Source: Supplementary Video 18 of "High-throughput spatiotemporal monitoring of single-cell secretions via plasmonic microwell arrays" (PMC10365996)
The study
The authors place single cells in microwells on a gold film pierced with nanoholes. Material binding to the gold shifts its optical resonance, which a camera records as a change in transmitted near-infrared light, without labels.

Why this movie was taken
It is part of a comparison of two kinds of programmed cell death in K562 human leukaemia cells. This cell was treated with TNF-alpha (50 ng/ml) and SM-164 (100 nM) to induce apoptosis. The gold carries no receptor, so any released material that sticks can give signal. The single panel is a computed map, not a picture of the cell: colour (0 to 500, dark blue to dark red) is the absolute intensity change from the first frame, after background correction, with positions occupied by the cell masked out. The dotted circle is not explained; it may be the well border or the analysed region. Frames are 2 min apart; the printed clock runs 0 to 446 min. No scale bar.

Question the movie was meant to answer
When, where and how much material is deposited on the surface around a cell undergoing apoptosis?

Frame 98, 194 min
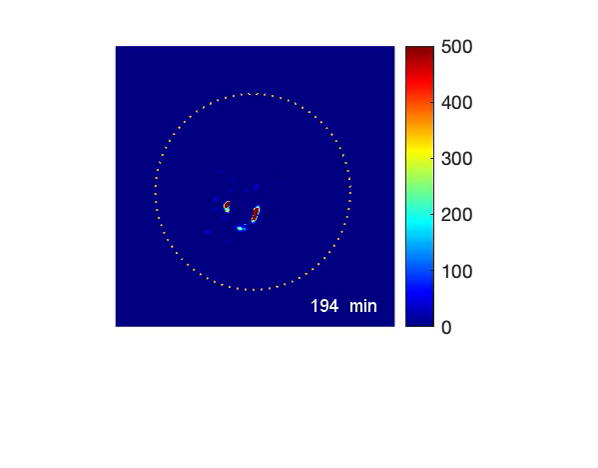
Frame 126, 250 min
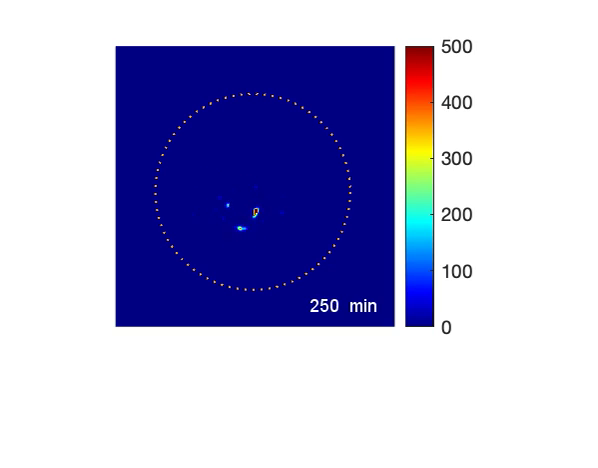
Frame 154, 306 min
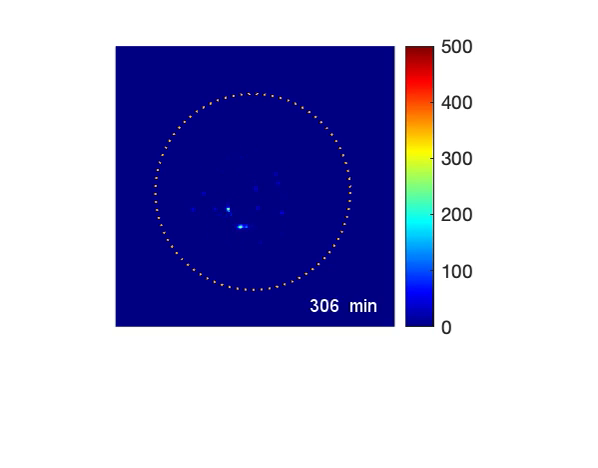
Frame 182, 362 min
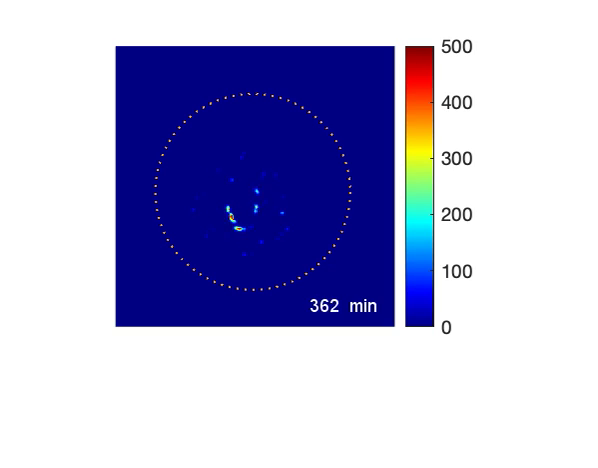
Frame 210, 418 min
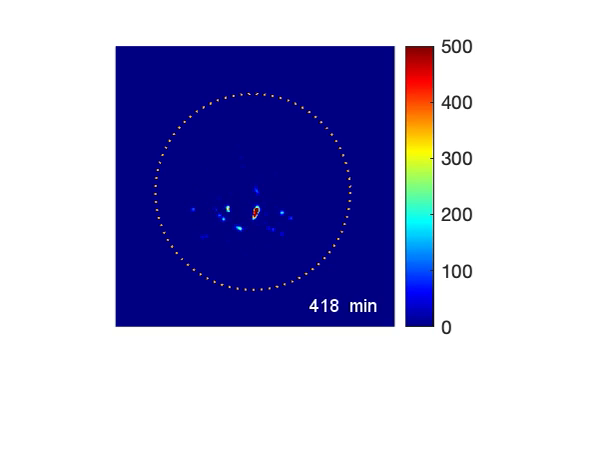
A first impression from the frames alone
One small elongated site stays at a fixed place for about five hours while the cell's remains shrink, shift and re-bleb. Seen in frames: a short streak parallel to the cell's lower edge is visible at about 140 min and recurs at nearly the same place in almost every sampled frame to 446 min. Its strength varies from below 100 to saturation. According to the notes, over this time the outline fell from about twice to 1.35 times its starting area, and the paired film darkens steadily at the site. Inference: a diffraction fringe or contact belonging to the cell's edge should move with that edge. A fixed site with steady darkening is better explained by membrane or protein left on the gold by a retracted body, a local footprint rather than a spill. The map's flicker argues against simple stable binding, unless the correction causes it.

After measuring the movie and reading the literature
Streak below dying cell follows cell's edge
In this one dying leukaemia cell, a small streak that seemed to stay on the gold for five hours is a faint dark band whose position shifted whenever the cell's lower edge shifted, so it is more likely part of the cell's own optical image than material left behind, although during the last four hours it moved less than the edge.

The map shows a short streak under one TNF/SM-164-treated K562 cell for hours. It is lit in 153 of 154 frames from 71 to 224. Is it a footprint left by a retracting body?

What cannot be tested comes first. There is no wash-off, membrane stain, focus series or second apoptotic cell, so the cause of the signal is inferred. One test also went against me: in frames 95-224 a fixed line predicts the raw data better (0.83) than a fully edge-locked one (0.63).

Two premises still fail. The cell does not withdraw from the site: it loses area mainly at the top, while its lower edge stays within rows 217-223. And the streak is not fixed over the claimed period: it sits near row 231 with the cell extended (frames 76-86), 227.6 after it pulls back, 226 when the edge rises, and 228 when it drops.

The paired optical movie shows a bright and then a dark band below the cell. The map streak lies on the dark one. Between six epochs, edge, dark band and map streak step in the same direction 5 of 5 times, though the last two steps are smaller than the edge's. The edge-aligned profile keeps its form in 4 of 4 epochs.

The reader's refutation test is met at the lowest position. Row 231 is dark when the cell is extended (z -5.9) and recovers afterwards (z +1.6), where a fixed five-level line would have stayed visible. Row 227 was dark before the extension, not during it, and dark again after. Darkening is not steady: depth goes from about 4 to 6, then 4.8.

After frame 95 following is partial, about 0.43 of full locking, with the row pattern of a shift but borderline significance (p 0.05). A centroid measure gave no significant late tracking (rho 0.15). Outline noise could cause this; so could a small fixed deposit, which I leave at 7%.

The processing explains the map's look. It takes an absolute difference from frame 1 and hides the union of all earlier cell positions; ground the cell has left is mostly dark late on. A dark lobe outside that union survives as apparent signal.

The band is strong only below the cell and is absent round a still, non-secreting cell, so an attached thin bleb is possible and 'diffraction' is an inference.

The paper shows these fragments in Fig. 5a and calls the release local and symmetric. A real apoptotic footprint is known in adherent cells. This movie gives no good evidence of one; its use is a caution about near-cell signal in this apoptosis map.

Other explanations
R1. Membrane or protein footprint left when the body retracted (first reader), about 8% as the main signal. For: nearly stationary in frames 95-224, where a fixed line fits best, and close to the lowest outline ever reached. Against: same-sign shifts in 5 of 5 steps, row 231 recovers, row 227 was dark before the greatest extension, and the outline reached only about 223-226 whereas the later band centre is 226-227.
R2. A thin, unsegmented bleb or protrusion attached to the lower margin, about 12%. For: one azimuth only, and incomplete following of the edge. Against: a paired bright band, similar offset in all epochs, no such body visible in the optical frames. It would still be cell-attached.
R3. Locally released content bound to the gold, about 4%. For: the paper's general reading. Against: no accumulation; depth is back to 4.8 by frames 191-224.
R4. Noise or fixed-pattern drift alone, about 1%. Drift does grow in a control patch and favours a fixed model, but the site is z -4.8 to -7.2 against same-sized boxes in empty well in the late epochs.

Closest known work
PMC12528690 (opened, passages), nearest biology: adherent apoptotic cells retract and leave a membrane 'footprint of death' on the substrate within the original cell boundary. Different here: a K562 cell, no stain, a signal just outside the greatest outline that shifts with the edge. 
PMC12021086 (opened, passages), nearest method: the same kind of sensor; says cell patterns give high pixel-intensity variation over time and masks the union of earlier cell positions. The passages read do not describe an edge band reaching outside that mask. 
PMC10365996 (source, opened): the same data and mask. 
PMC4289309 (opened, passages): surface plasmon imaging of cells and their secretions; no edge-tracking band in the passages read. 
PMC11425908, PMC12697793: abstracts only. 
Left as new: only the caution that, in this one apoptosis map, near-cell signal can come from the cell's own edge. That is an artefact note, not a biological finding.

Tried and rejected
1. Fixed deposit as the sole cause over the whole movie: rejected by row 231 recovery and 5 of 5 same-sign steps. A fixed part added after frame 95 is not rejected. 
2. Full edge-locking in the late window: not supported; fixed fit 0.83, moving fit 0.63, motion fraction 0.43. 
3. Mask clipping as the whole explanation: insufficient; the band is in the raw movie, and the mask hides its inner neighbour. 
4. Mask test by overlap with drawn outlines: ambiguous, and the instantaneous outline fitted better than the cumulative one, probably because the drawn line is thick; the late vacated-area test and Methods support the cumulative mask. 
5. Full ring fringe: not found in this cell or in the Video 9 cell. 
6. Background level as cause of the flicker: speckle count vs mean shift rho 0.08; streak peak vs speckle count rho 0.33.

